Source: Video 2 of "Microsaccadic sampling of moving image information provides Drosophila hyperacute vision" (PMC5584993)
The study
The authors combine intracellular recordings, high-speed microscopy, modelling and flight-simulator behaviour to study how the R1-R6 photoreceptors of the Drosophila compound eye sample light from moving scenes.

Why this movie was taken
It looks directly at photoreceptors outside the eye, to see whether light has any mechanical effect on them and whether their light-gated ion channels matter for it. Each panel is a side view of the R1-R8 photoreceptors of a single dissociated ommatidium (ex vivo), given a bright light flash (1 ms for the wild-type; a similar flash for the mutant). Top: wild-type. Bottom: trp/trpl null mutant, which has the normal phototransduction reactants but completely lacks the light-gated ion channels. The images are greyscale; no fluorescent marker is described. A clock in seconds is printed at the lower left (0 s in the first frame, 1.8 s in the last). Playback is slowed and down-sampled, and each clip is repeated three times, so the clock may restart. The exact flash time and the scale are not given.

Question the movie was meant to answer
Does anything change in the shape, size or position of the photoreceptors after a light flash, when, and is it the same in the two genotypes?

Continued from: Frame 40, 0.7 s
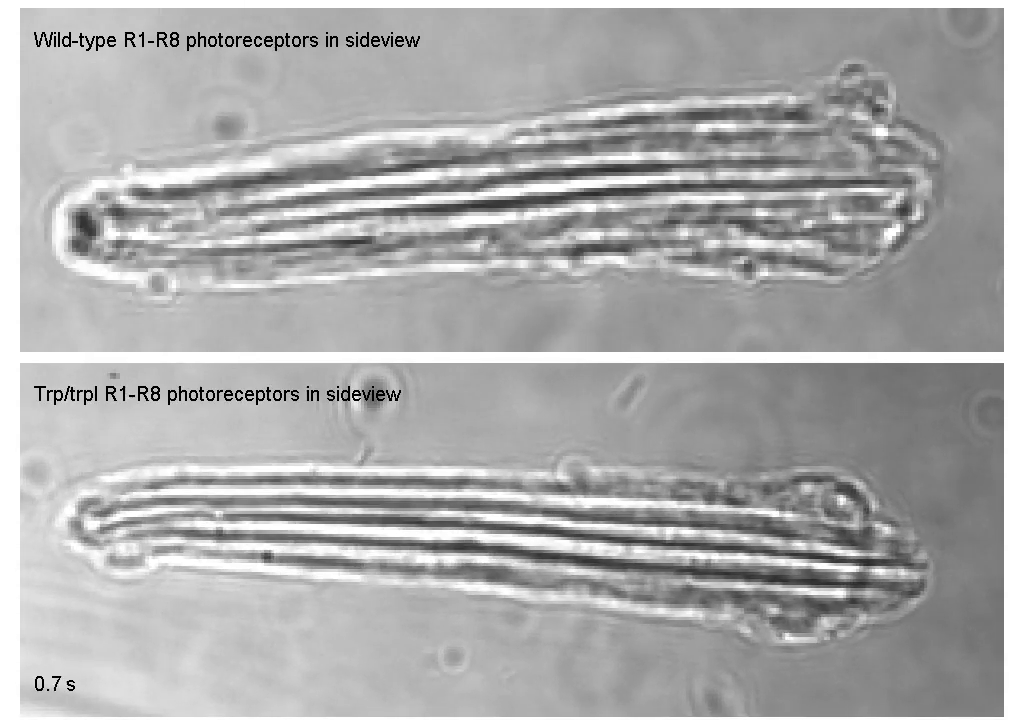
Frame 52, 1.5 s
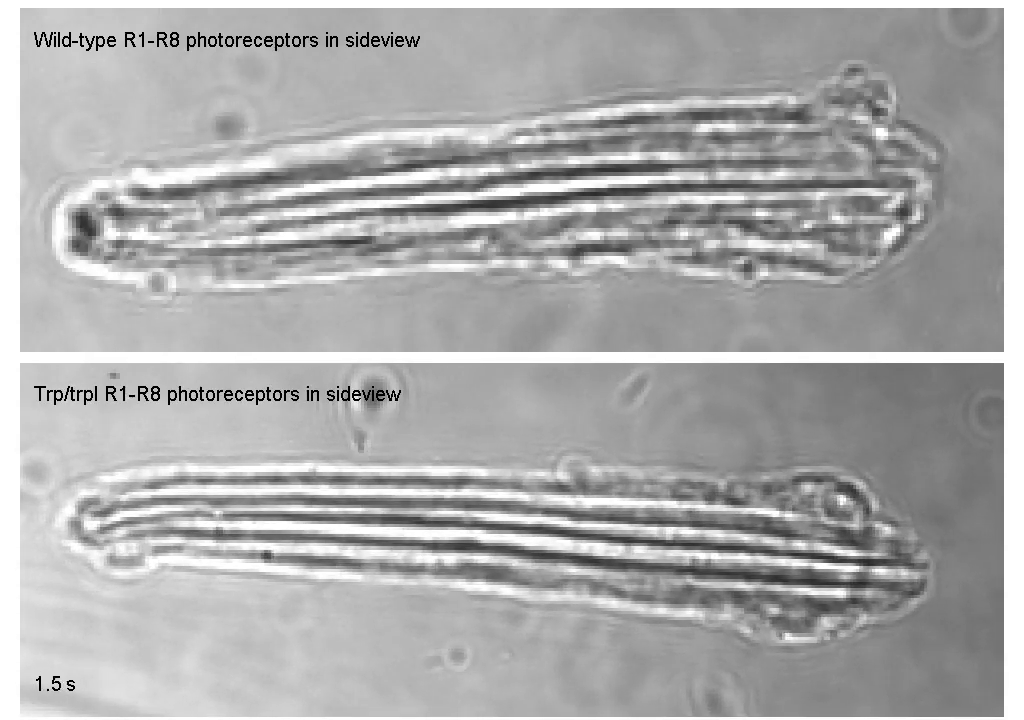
The trp/trpl photoreceptors are close to a steady, shortened state: from 0.7 to 1.5 s they lengthen by only about 0.1%, to about 1.3% below their starting length. The part between the narrow tip and mid-length straightens further, so the remaining bend is concentrated near the tip. The wild-type bundle keeps its shortening of about 0.4% to within frame-to-frame variation, but its broad end continues to swing away from the vesicle cluster until about 1.2 s and then stops.

If PIP2 loss sets the remaining shortening, the microvilli have probably not yet rebuilt enough of it to re-extend, which would fit the slow resynthesis reported in other work (half-time about 40 s in intact flies, PMC4712823). The slow wild-type swing is a change of shape without a change of length. Unequal relaxation of the cells, ion and water entry through the open channels, or settling of the freed end could each cause it, and a single bundle cannot separate them.

The loose rods turn back and forth without a shared direction, which looks like thermal tumbling rather than flow.

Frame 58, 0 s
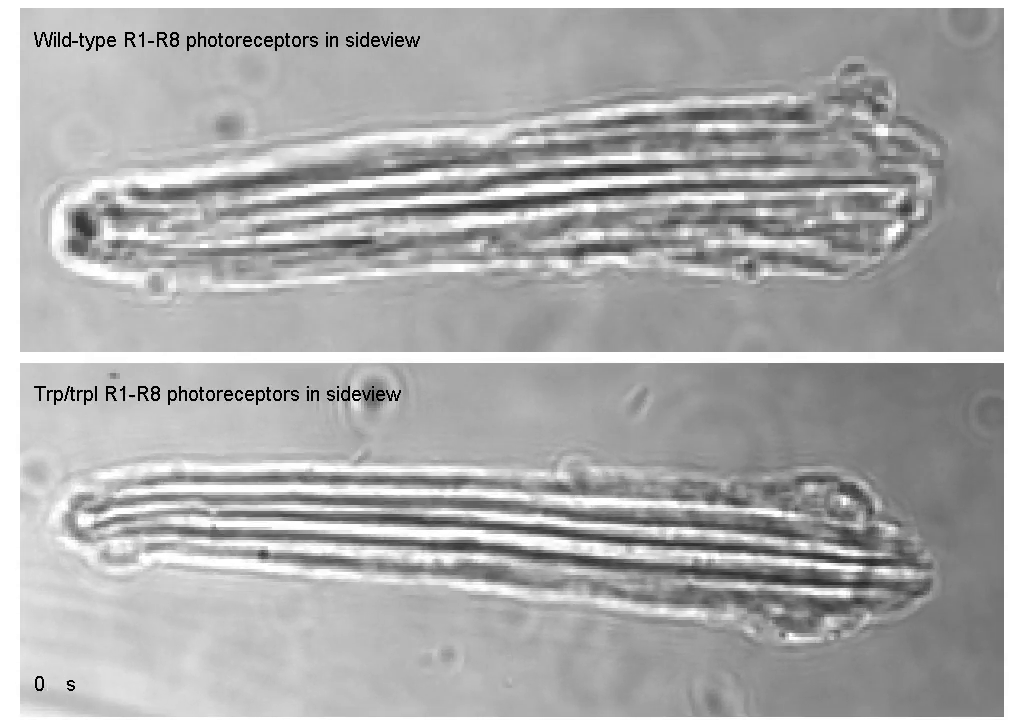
Both sets of photoreceptors stay shortened from 1.5 s to the end of the recording at 1.8 s. Their apparent re-extension at 0 s is the clip restarting again, not recovery. Beside the end state, the starting trp/trpl bundle is about 1% longer and its narrow end less swung to one side. The granule, narrow-end bleb and both tips lie farther from the nearly fixed mid-length bleb, by amounts roughly proportional to their distance from it. Contraction was therefore probably spread along the rhabdomeres rather than a collapse at one damaged end.

That suits the PIP2 idea: microvilli lie across each rhabdomere and stack along its length, so if each thinned by about 1%, the whole stack would shorten by a similar fraction. Any widening or narrowing of the bundle is too small to measure here.

The wild-type narrow-end bleb and broad-end granule also start slightly farther apart, by roughly half a percent. This agrees with the earlier comparison but adds no new trial.

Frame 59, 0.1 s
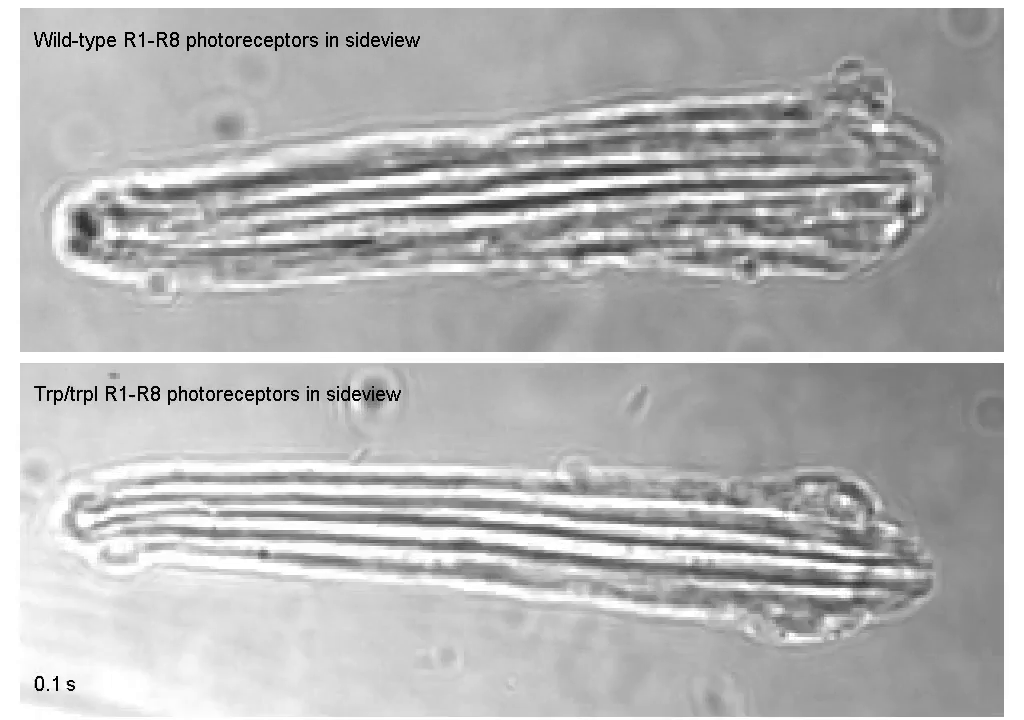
The wild-type photoreceptors contract within the first 0.1 s, and the pull seems to be shared along the bundle. The narrow-end bleb moves toward mid-length, while the granule and the membrane lobes at the broad end move the opposite way, the outermost lobes furthest. The stripes near mid-length barely shift. That gradient resembles the mutant's and suggests many small contractions summed along the rhabdomeres, totalling about 0.4% of length. The broad end also swings toward the vesicle cluster by nearly as much as the whole bundle shortens, whereas the narrow end stays in line, so the pull is uneven or the narrow end is better anchored.

The trp/trpl photoreceptors do not move while the presumed flash brightens their panel: granule, blebs and both tips hold position. Light absorption alone therefore produces no visible jump in this frame, as expected if rhodopsin, Gq and PLC must first remove enough PIP2. The frame may fall very early in the flash, though, so it cannot measure that delay or exclude heating.

This is a second replay, so it adds no new trial, and the wild-type's lead still probably reflects unaligned flashes.

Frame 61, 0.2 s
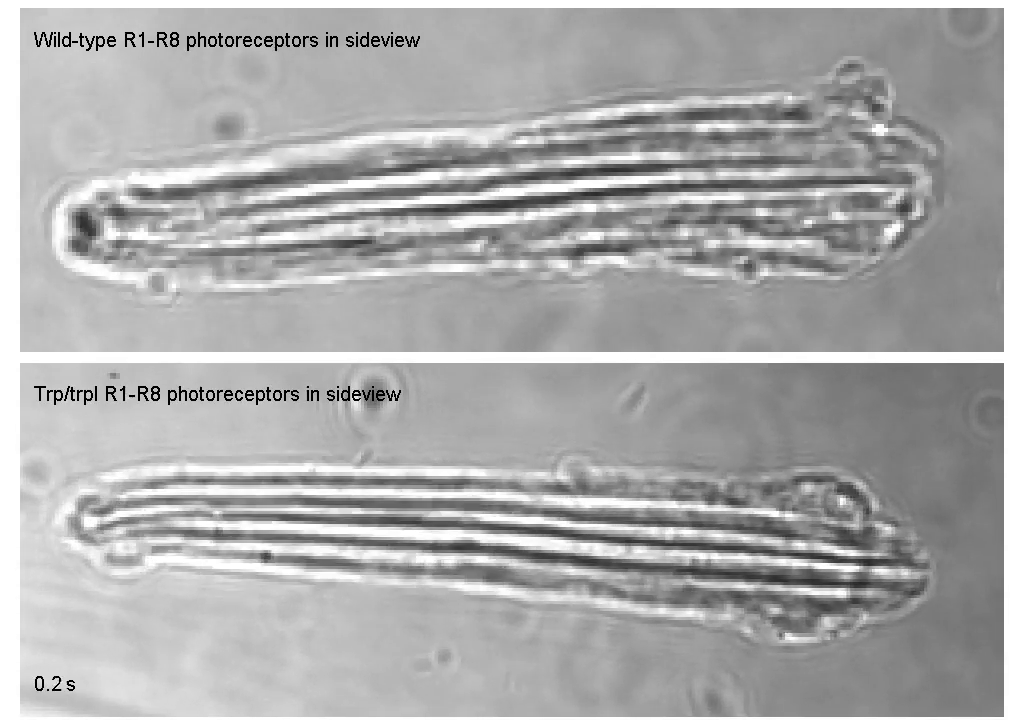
The trp/trpl photoreceptors shorten by about 1.0% and bend as the presumed flash fades, and an internal landmark helps show how deep the contraction goes. A small kink within the stripes, between the narrow-end bleb and the granule, shifts toward mid-length along with them, while the opposite tip draws in by about two-thirds as much as the narrow end and the mid-length bleb stays nearly put. The interior therefore moves along with the surface, so membrane retracting around the outside is less likely than shortening of the rhabdomeres themselves, still without TRP/TRPL current. PIP2 loss in the microvilli remains the probable trigger.

All three landmarks also swing to the same side, so the pull is probably unequal across the bundle or partly anchored. In other work on intact eyes, photoreceptors recoil axially and swing sideways after a flash (PMC8894348), which shifts where they sample light; free cells show the movement but not its optical effect.

The wild-type bundle holds its length, but its broad end swings back most of the way from its sideways excursion. This replay repeats the same trial.

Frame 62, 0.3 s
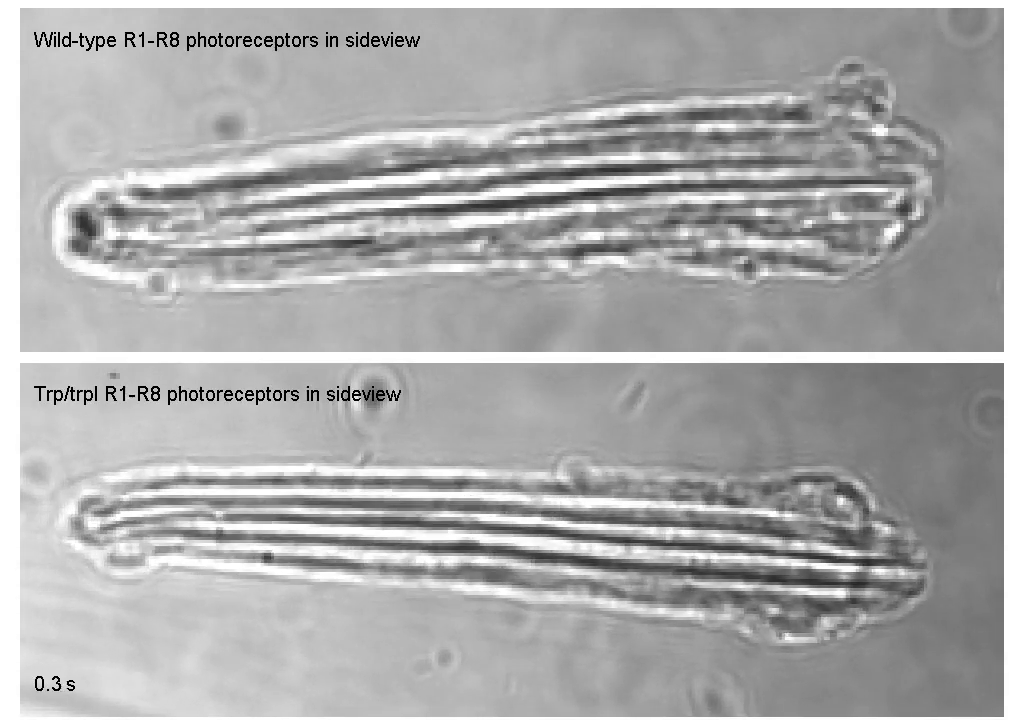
The trp/trpl photoreceptors keep contracting after the presumed flash has faded, adding a further 0.5-0.6% to reach about 1.6%. The narrow end and the opposite tip move inward about equally, with the granule and the kink within the stripes following. The sideways swing grows as well, so shortening and bending still go together and probably share one cause: rhabdomeres pulling unequally across the bundle.

Upstream signalling may simply outlast the light. In other work, Ca2+ entering through TRP/TRPL restrains PLC; without it, light depletes PIP2 faster and at lower intensity (PMC4712823) and contractions are greatly enhanced (PMC5472182). Channel-less cells could therefore keep cleaving PIP2 for longer. Mechanical settling remains an alternative.

The wild-type bundle holds its length while its broad end returns to its starting line. Its quicker finish would suit faster shut-off, but unaligned flashes prevent that comparison, and this replay adds no new trial.

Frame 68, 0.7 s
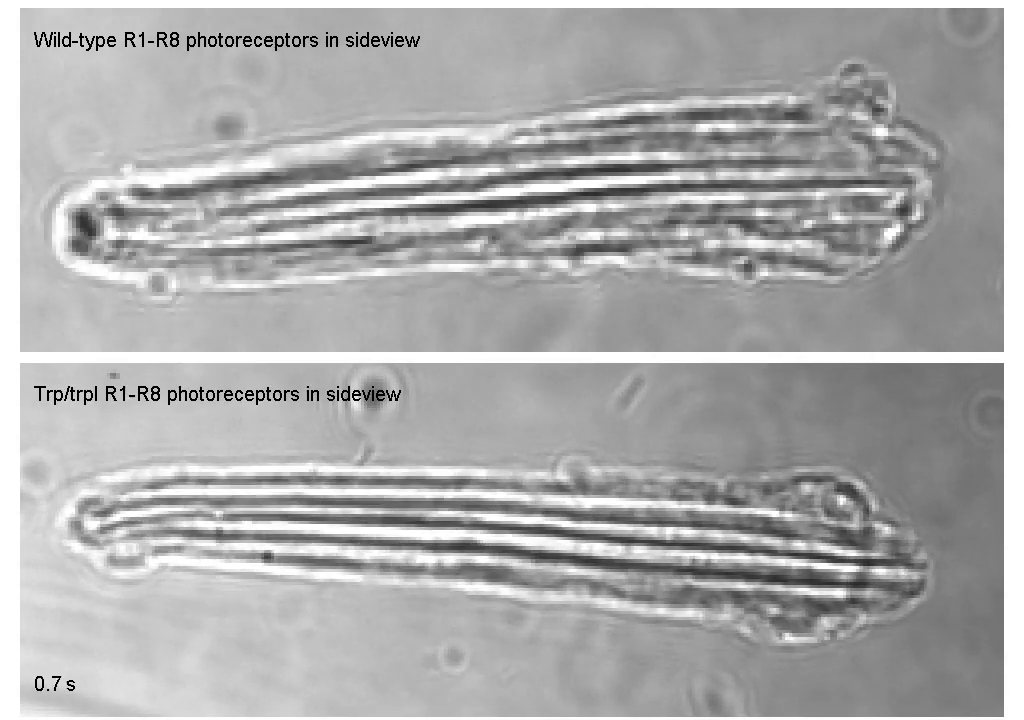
The trp/trpl photoreceptors pass their peak and partly lengthen again. Shortening rises to about 1.7% at 0.4-0.5 s, then falls to about 1.4% by 0.7 s as the narrow-end bleb, the kink within the stripes, the granule and the opposite tip all slide outward. The region behind the narrow tip begins to straighten, while the tip stays deflected. This limits my suggestion that channel-less cells keep cleaving PIP2 for longer: after about 0.5 s, any further cleavage no longer outweighs the recoil.

The mutant may have stopped because its accessible PIP2 ran low; other work finds severe PIP2 depletion in illuminated trp and trpl;trp mutants (PMC4712823). Metarhodopsin shut-off or elastic resistance could equally set the peak. A second flash would help: depleted microvilli should barely contract again, whereas cells that had simply shut off should.

The wild-type photoreceptors keep their shortening without recoil, but their broad end drifts slowly sideways, past its starting line. The rod beside the mutant bundle only turns and shifts slightly, and this replay adds no new trial.

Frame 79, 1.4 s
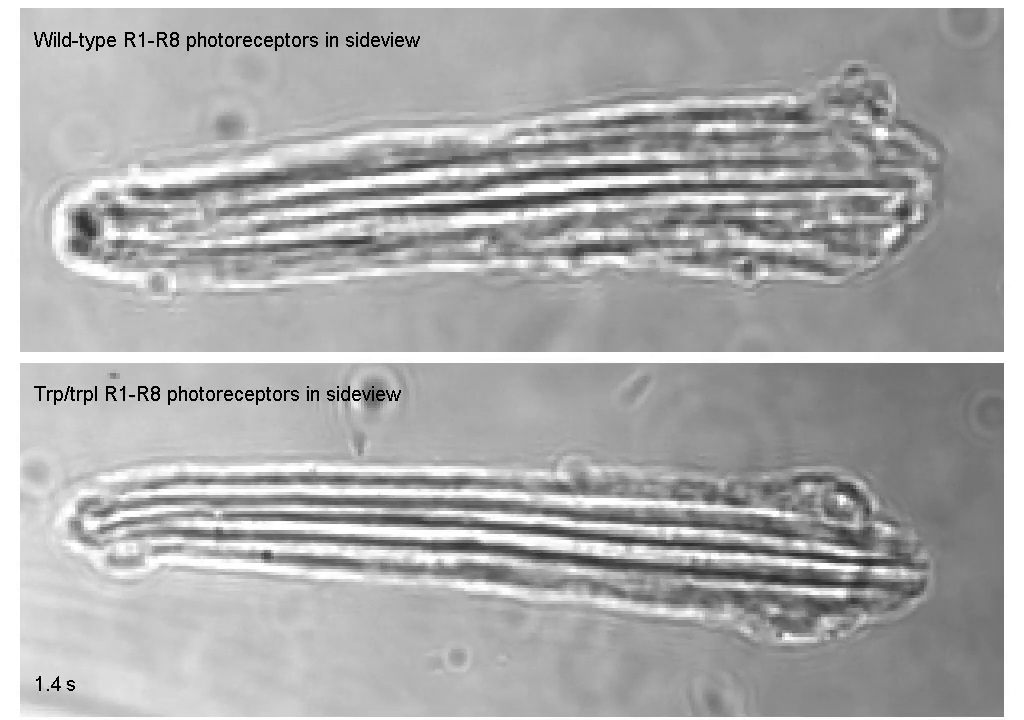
The trp/trpl photoreceptors stay about 1.3% shortened, re-extending by only about 0.1% from 0.7 to 1.4 s. The narrow tip remains swung to one side while the region behind it straightens further. The wild-type bundle keeps its shortening of about 0.4%, and its outline does not clearly widen, but its broad end swings on, away from the vesicle cluster, and stops at about 1.2 s. If the wild-type channels opened, which this movie does not record, the ions and water that entered caused no obvious swelling; whether they contribute to this slow bending is unknown.

If PIP2 loss set the new length, a long hold is expected in both genotypes: in other work its resynthesis has a half-time of tens of seconds (PMC4712823), so this clip is too short to show the microvilli regaining lipid. Only a longer dark recording could distinguish slow recovery from cells stuck to the dish or permanently altered. The loose rods only turn and jitter beside the cells. This replay adds no new trial.

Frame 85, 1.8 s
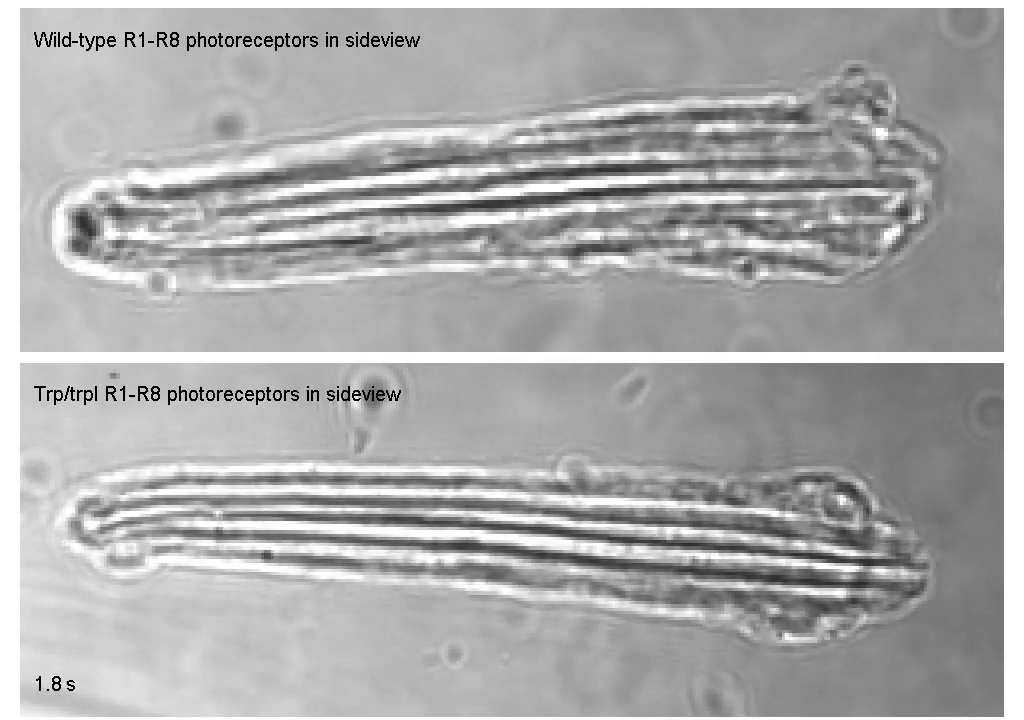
Both sets of photoreceptors hold their contracted state to the end of the recording. From 1.4 to 1.8 s the trp/trpl narrow-end bleb, internal kink, granule and opposite tip stay in place, as do the wild-type landmarks now that the broad end has stopped swinging, while the loose rods beside the mutant cells keep turning. The remaining shortening is therefore stable once the early recoil is over, as expected if microvillar PIP2 is rebuilt slowly, though adhesion to the dish could also hold it.

Overall, the mutant contracts quickly to about 1.7%, gives back just over a quarter of that and ends about 1.3% short; the wild-type contracts by about 0.4%, keeps that shortening and bends slowly. TRP/TRPL channels are thus not needed for movement, which points to an earlier step, probably PIP2 cleavage. A mutant lacking PLC would test this directly.

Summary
In fly photoreceptors, light-activated rhodopsin switches on Gq and PLC, which cleaves the microvillar lipid PIP2; TRP/TRPL channels then open. Earlier work attributes fast contractions to this cleavage (PMC8894348): each microvillus shrinks a little and the pulls add up along each rhabdomere. The wild-type bundle shortened by about 0.4% by 0.1 s, both ends moving inward, and its broad end swung sideways. That swing reversed by 0.3 s and continued slowly past its starting line until about 1.2 s, while the length held. The trp/trpl bundle did not move while its panel brightened at 0.1 s, presumably with the flash. It then shortened by 1.0% at 0.2 s, 1.6% at 0.3 s and about 1.7% at 0.4-0.5 s, bending as it did so. It recoiled to about 1.4% by 0.7 s and ended about 1.3% short at 1.8 s. Displacement grew roughly in proportion to distance from mid-length, so contraction was spread along the rhabdomeres. Apparent full re-extensions were clip restarts. PIP2 was not imaged, so its loss is the likely cause, not an observed one.

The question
Yes, photoreceptors of both genotypes move. The trp/trpl cells shorten and bend between 0.1 and 0.4-0.5 s, then partly recoil (compare 0, 0.2, 0.4, 0.7 and 1.8 s). The wild-type cells shorten by 0.1 s and bend one way, then the other (compare 0, 0.1, 0.3 and 1.3 s). Their movement is small but exceeds that of fixed debris. Width shows no consistent change. TRP/TRPL channels are therefore not required, pointing to an earlier step. The mutant's contraction is about four times larger here, in line with other work reporting greatly enhanced contractions without the channels (PMC5472182). The movie alone cannot settle size or speed: there is one bundle per genotype, replays are not new trials, flashes may be unaligned and unequal, and no unflashed control is shown.

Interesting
1. The mutant gives back just over a quarter of its shortening, mostly between 0.5 and 0.7 s, then holds the rest. PIP2 resynthesis, with a half-time of about 40 s (PMC4712823), is too slow for this recoil, so elastic recovery or a declining pull is more likely; lost PIP2 or adhesion could explain what remains. I am confident of the recoil, though one abrupt step within it may reflect frame sampling, and less sure of the cause. In an intact eye filmed in the same study, rhabdomere tips also jump with each flash and slide partly back. Longer dark recordings, repeated flashes, a PIP2 reporter and PLC-null (norpA) cells would test this.

2. Both bundles bend as they shorten: the mutant at its narrow half, the wild-type at its broad end. Rhabdomeres may pull unequally, which in the eye could move their light-sampling position; uneven adhesion is an alternative. The bending is clear, its meaning uncertain. Flashing selected rhabdomeres should bend the bundle predictably if pull is unequal.

3. The wild-type broad end swings one way within 0.1 s, back by 0.3 s, then slowly the other way until about 1.2 s, by about 0.7% of bundle length in all. Length stays constant, so bending and shortening can separate. Unequal relaxation, ion and water entry, tilt or settling of the freed end could explain the slow phase. The movement is clear, its cause unknown. Unflashed controls, channel blockers and focal stacks would help.

